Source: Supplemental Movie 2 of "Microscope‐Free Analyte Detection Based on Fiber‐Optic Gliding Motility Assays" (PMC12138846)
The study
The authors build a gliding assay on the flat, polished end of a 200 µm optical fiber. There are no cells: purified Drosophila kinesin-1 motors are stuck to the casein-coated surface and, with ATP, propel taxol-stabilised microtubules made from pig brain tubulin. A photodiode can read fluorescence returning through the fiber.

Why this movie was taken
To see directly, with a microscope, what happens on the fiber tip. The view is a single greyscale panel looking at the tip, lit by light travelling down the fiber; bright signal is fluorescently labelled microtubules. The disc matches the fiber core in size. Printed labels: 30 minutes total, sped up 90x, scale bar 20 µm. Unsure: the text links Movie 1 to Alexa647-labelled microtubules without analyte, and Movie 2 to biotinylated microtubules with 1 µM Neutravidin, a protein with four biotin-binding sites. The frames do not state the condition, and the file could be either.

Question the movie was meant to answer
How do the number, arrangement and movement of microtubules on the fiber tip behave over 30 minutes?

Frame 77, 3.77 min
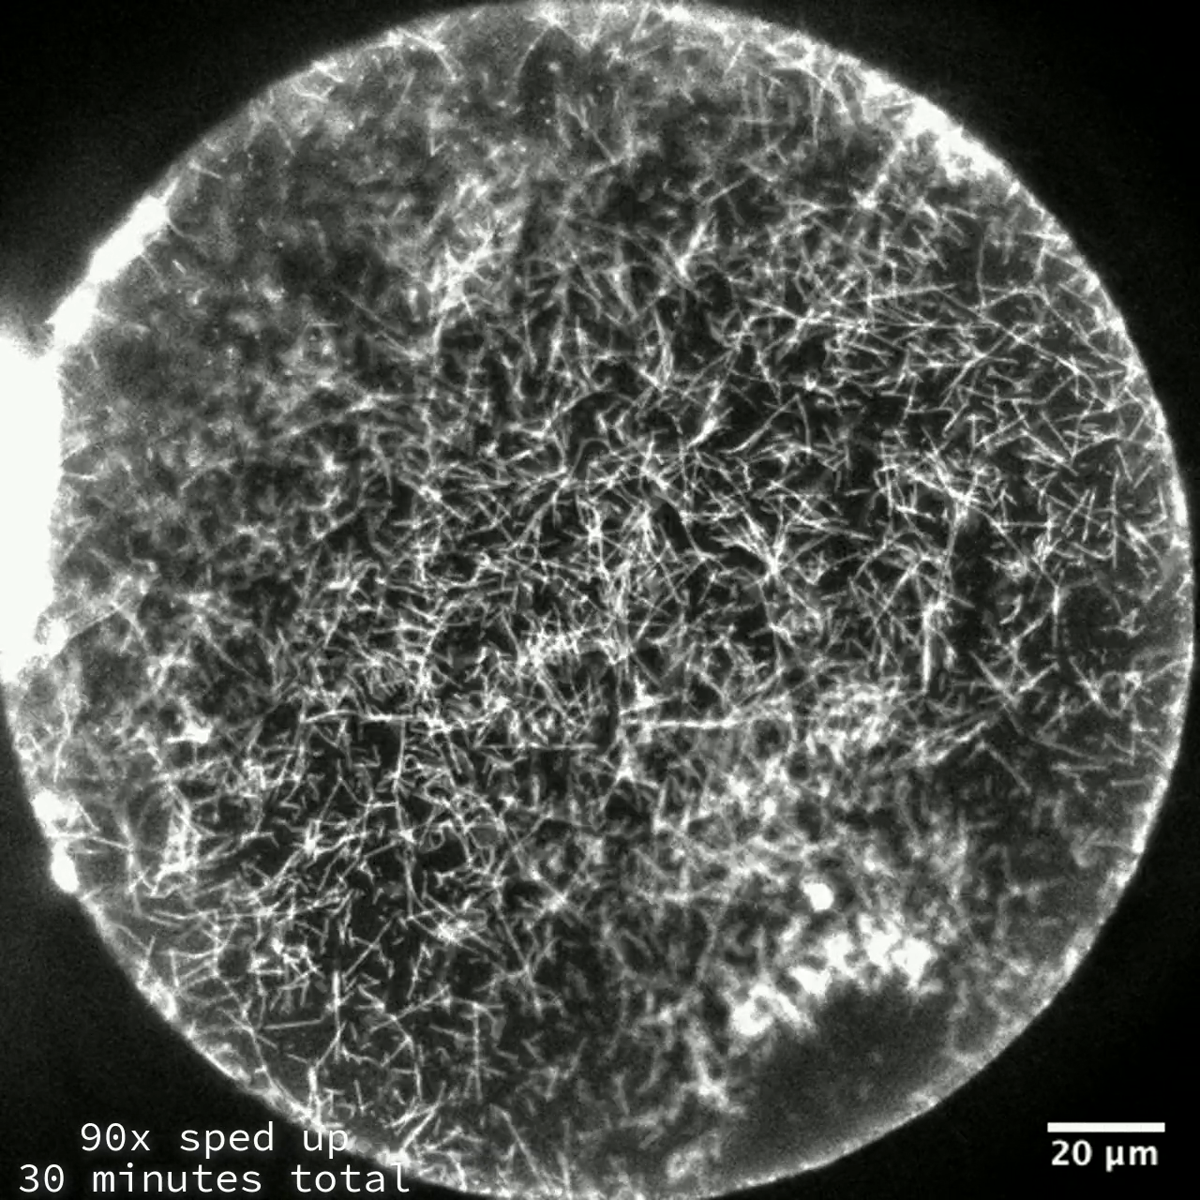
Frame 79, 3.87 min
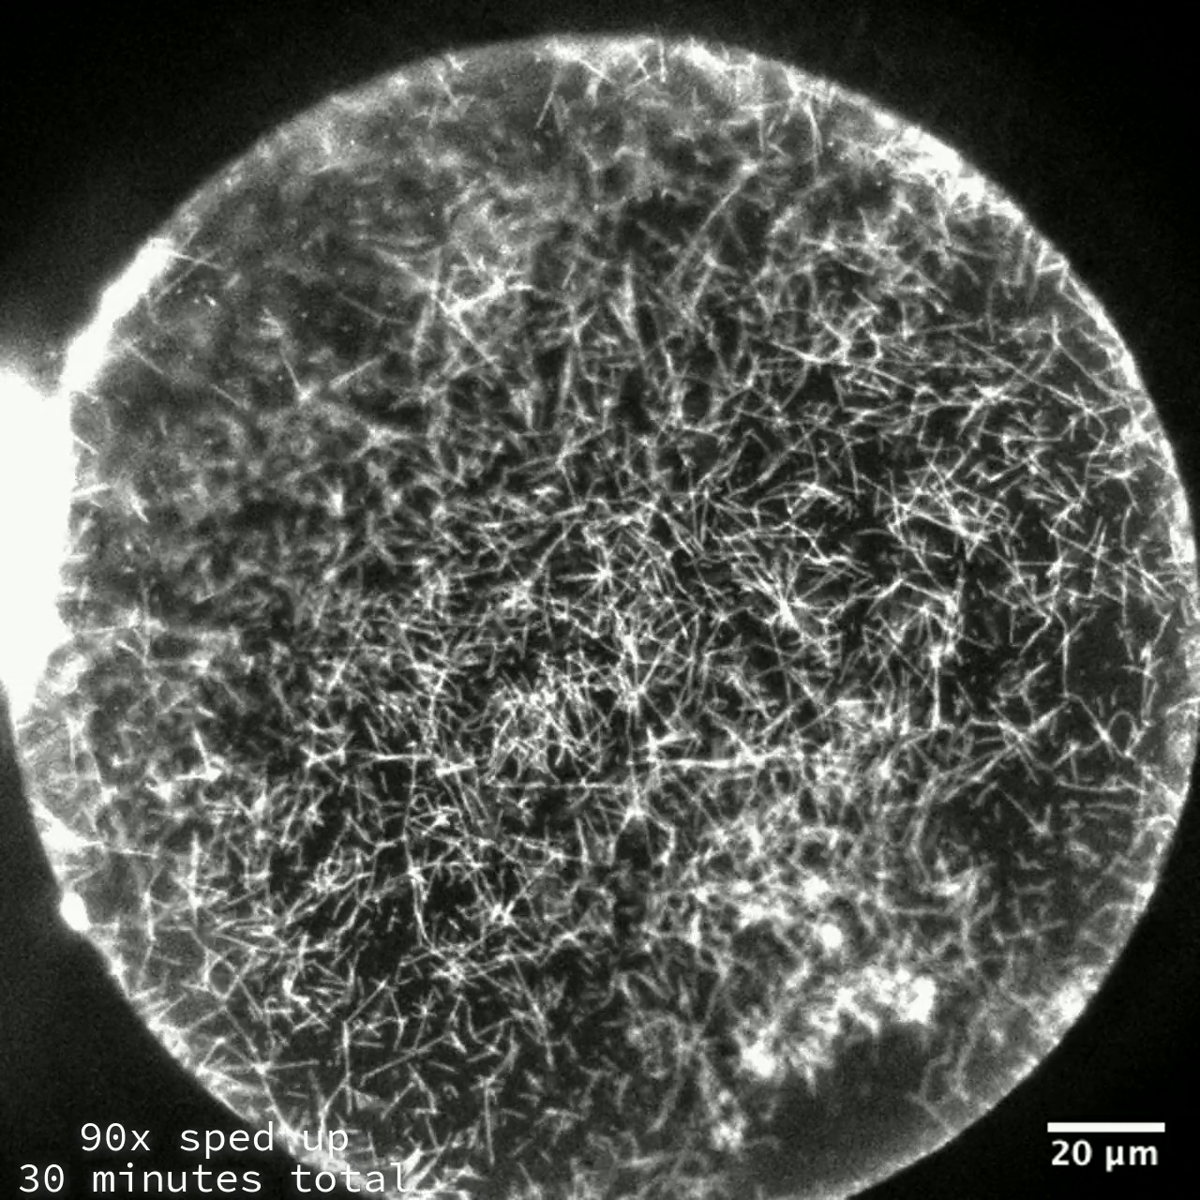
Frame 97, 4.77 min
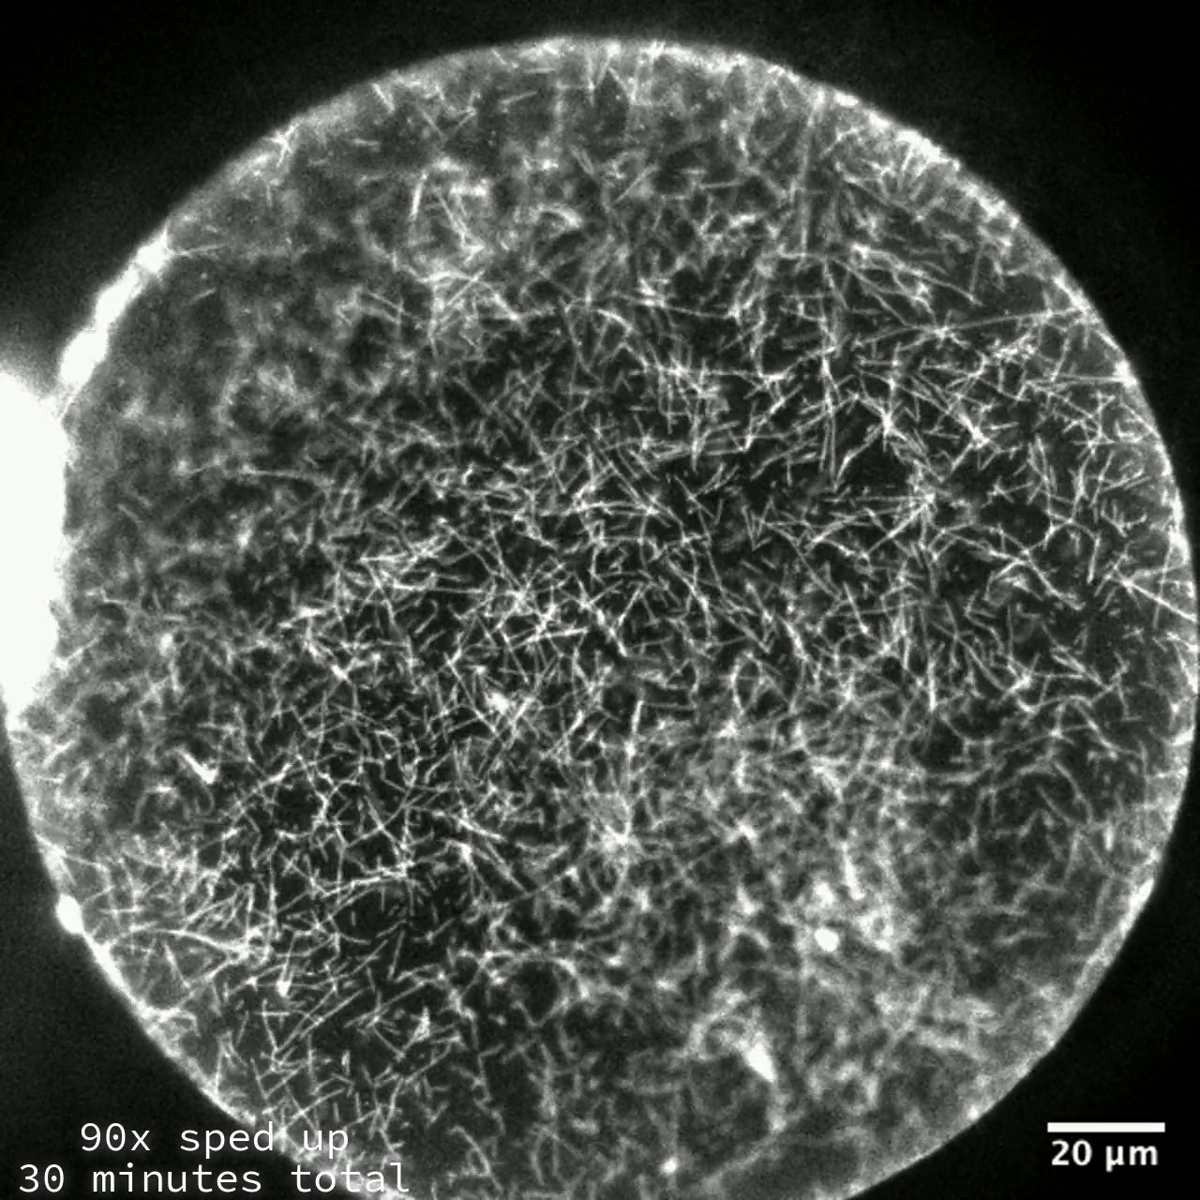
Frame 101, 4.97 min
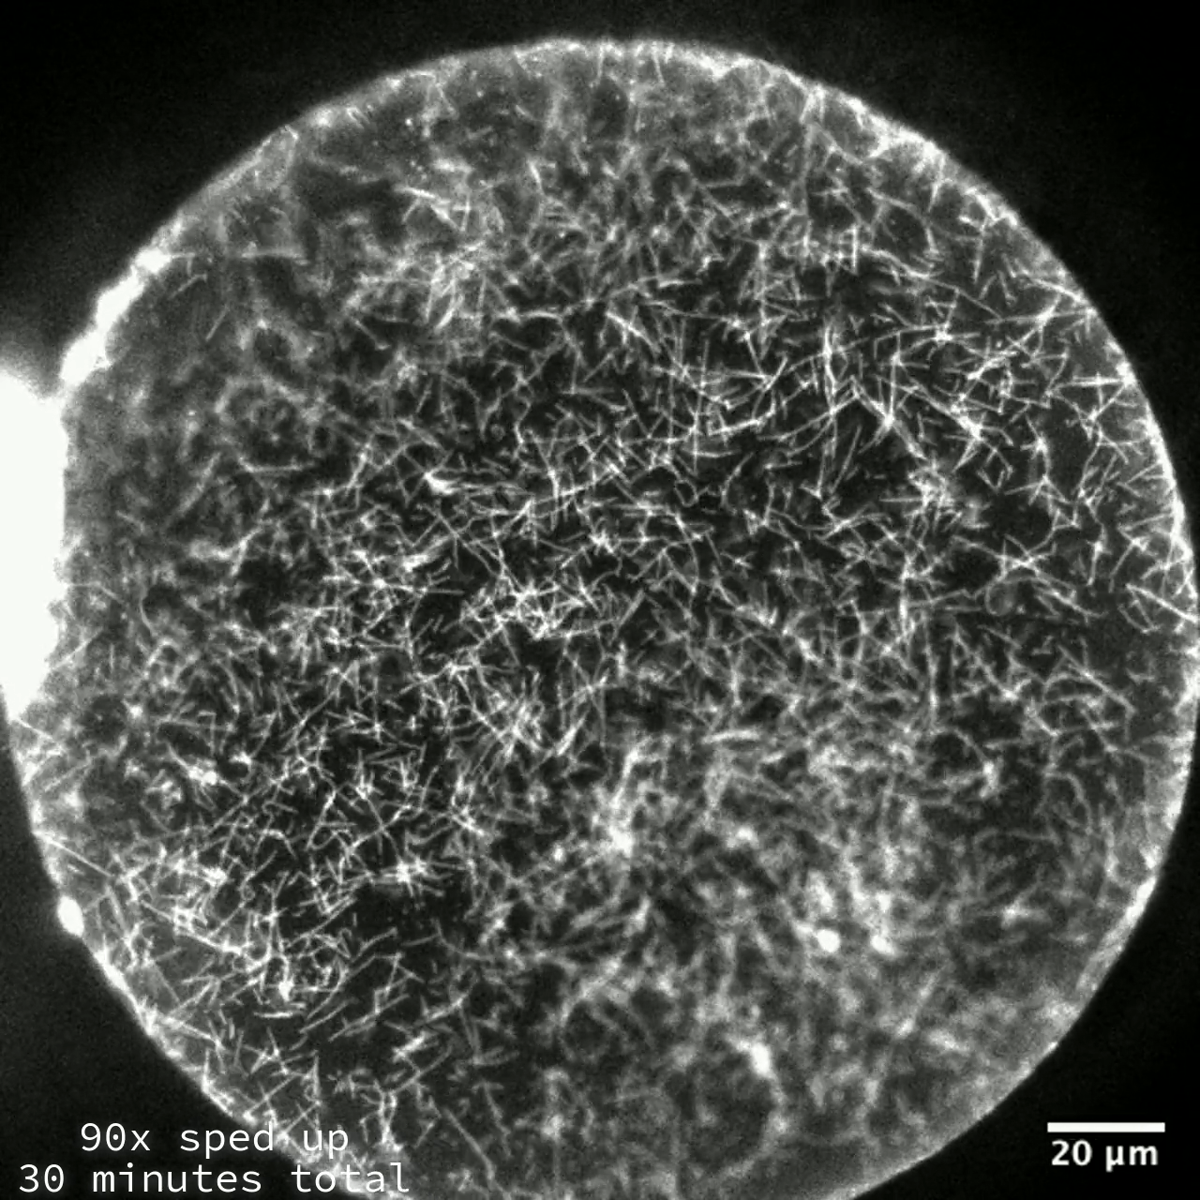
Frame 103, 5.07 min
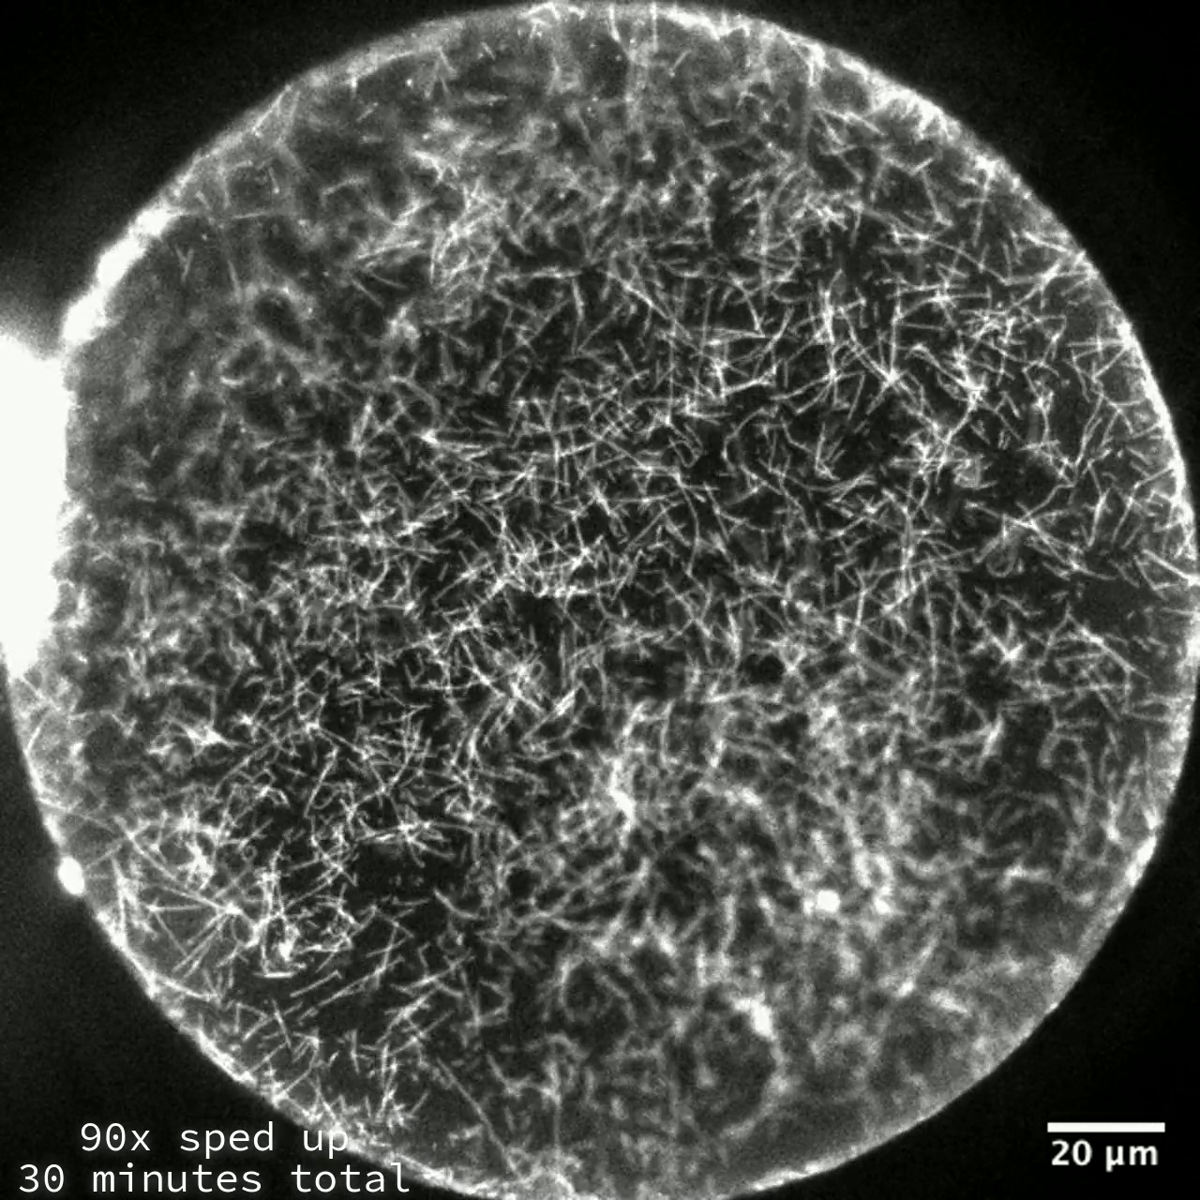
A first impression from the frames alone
The empty patch opens during a reversible displacement of the whole fiber. Seen: the fiber shifts by about 7 µm between 3.77 and 3.87 min, stays displaced at 4.27, 4.77 and 4.97 min, and is back by 5.07 min. The patch, empty for nearly four minutes, fills inside this window: its signal rises from about two-fifths of its surroundings at 3.97 min to four-fifths at 4.37 min. The notes treated the shift and the filling separately. Inference: a mechanical jolt may have freed something covering motor-competent surface, such as a bubble or drop, or the release of that object moved the fiber. Either way the filling would be an access event rather than a change in the motors. Another fiber shift occurs near 0.30 min without visible filling, so coincidence remains possible.

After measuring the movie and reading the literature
Bare patch closes, opens and closes again
On both filmed fiber tips a bare patch at the rim holds gliding microtubules back, opens and later closes again in the same place; in this movie it began to open a minute before the fiber shifted, which looks more like something touching the tip than like a single jolt.

The kinesin-coated fiber tip should let microtubules glide everywhere. Here a rim patch of about 625 µm² stays bare for nearly three minutes while filaments pile up along its edge. The first reader saw it fill while the fiber was displaced by about 7 µm and suggested a jolt had uncovered usable surface.

Contact itself was not imaged, so any cause remains inference. What can be checked is order and reversibility.

The displacement and the filling are real. The order is wrong for a jolt in this movie: the bare area falls from about 625 to 442 µm² before the jump, at four thresholds and with no step at it. The reader's refutation test is met. Across both movies, shrinkage leads the shift in 2 of 3 events, clearly only in one, and coincides with it in 1 of 3. Nearness in time proves little: 43% of this movie lies within a minute of some shift.

The patch also comes back. Shortly after filling, from about 4.7 to 5.5 min, filaments inside it stand still (correlation 0.82 over 0.6 min, against 0.25-0.51 elsewhere) and move again at about 5.66 min, when focus jumps. Matched blur does not mimic this. At 22-23.4 min, just after another shift, the same place is still and nearly bare again; bead-free correlation is 0.90 against 0.36 before. That spell is also when the fiber jitters least. In the other movie the patch opens by about 18.6 min and is bare and still again at 20.5-23 min. So exclusion returned in 2 of 2 tips; holding and release was seen in one.

The simplest account is that a slightly tilted fiber end touches, or almost touches, the coverslip of the imaging cell. A bubble could shrink and gather filaments but would have to return to the same place. Several measurements do not help: freezing begins before the jump back, a 40-pixel shift at 0.2-0.3 min opened nothing, focus near the patch hardly changes during the first shrinkage, and jitter in the other movie does not clearly separate open from closed. Filaments are few late on, so the late closures rest on weak texture.

The source text I read, the supplement text and Figures 2-4 do not report this; Figure 2C shows the patch unremarked and identifies this file as the no-analyte recording. The nearest opened papers deal with whole-tip decay and filament height. I judge this a mounting artefact. A tip resting on a surface could bias the decay curve the sensor relies on; that effect was not measured.

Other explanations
1. Gas bubble or drop (about 13%). For: smooth accelerating shrinkage, pile-up at the boundary, possible pinning of the fiber. Against: a patch that comes back in the same place after filaments have crossed it, in 2 of 2 movies, and filaments held in place rather than swept. Not excluded without transmitted light.
2. The jolt triggers the opening, as first proposed (about 10% as a general cause). For: 1 of 3 events coincides within one sample (483 to 320 µm², 14.36 min), and there a shift may well have changed the contact. Against: 2 of 3 events shrink first; in the main movie 29% of the empty area was already lost. The reader's own refutation is met in the main movie.
3. Coincidence of shifts and patch events (about 10%). For: in the main movie 43% of all time lies within 1 min of a shift >6 px, so nearness within a minute is weak evidence; shifts at 1.39, 9.9 and 16.6 min had no identified patch event. Against: the same-sample event (9% of main-movie time lies within 0.1 min of a shift).
4. Motor inactivation or local ATP shortage (about 5%). For: a narrow gap could be starved, and starvation would also freeze filaments. Against: abrupt, reversible, tied to focus and movement. ATP was not measured. It can coexist with contact.
5. Optical or registration artefact (about 3%). Against: fiber coordinates, four thresholds, blur control, regional and tile comparison.
Percentages are rough and partly overlap (trigger versus cause).

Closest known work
Nearest opened: PMC12138846 (source, opened): same movies, same geometry; reports whole-tip decay and rejoining, not the patch. PMC6510761 (passages opened): height of microtubules gliding over kinesin, relevant to how thin a gap must be to hold one; no ceiling, exclusion or pinning. 
Abstract only, not opened: PMC13690612, sub-200 nm channels constrain kinesin-driven microtubules, but by fabricated geometry rather than a reversible contact; PMC4569553, obstacles and interference imaging.
What is left as new against the opened papers: a patch on a motor-coated tip that repeatedly excludes, and once held, gliding microtubules. Eight searches found nothing closer; they cover only titles and abstracts of open papers, so this is weak.

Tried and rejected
- My first draft said the late empty area in the other movie was only a threshold failure and left the 22-23.4 min jitter spell unexplained; a check shows still, bare patches at those times, so both statements are withdrawn. The late area numbers themselves still merge with dim surroundings and are not used.
- Free-radius circle fit failed in some frames, replaced. Temporal-difference 'quiet area' was focus-sensitive. Rim-edge width too noisy. Tip-wide frozen fraction rises late from fixed debris. Uncorrected patch correlation late in the movie is inflated by beads (0.59-0.89), so a bead-free mask was used.
- Jitter against patch correlation (Spearman -0.73 in 0-8 min, -0.46 overall) is confounded, because jitter and registration error lower correlation and windows overlap; its p-values are not used.
- One registration run ran out of memory.

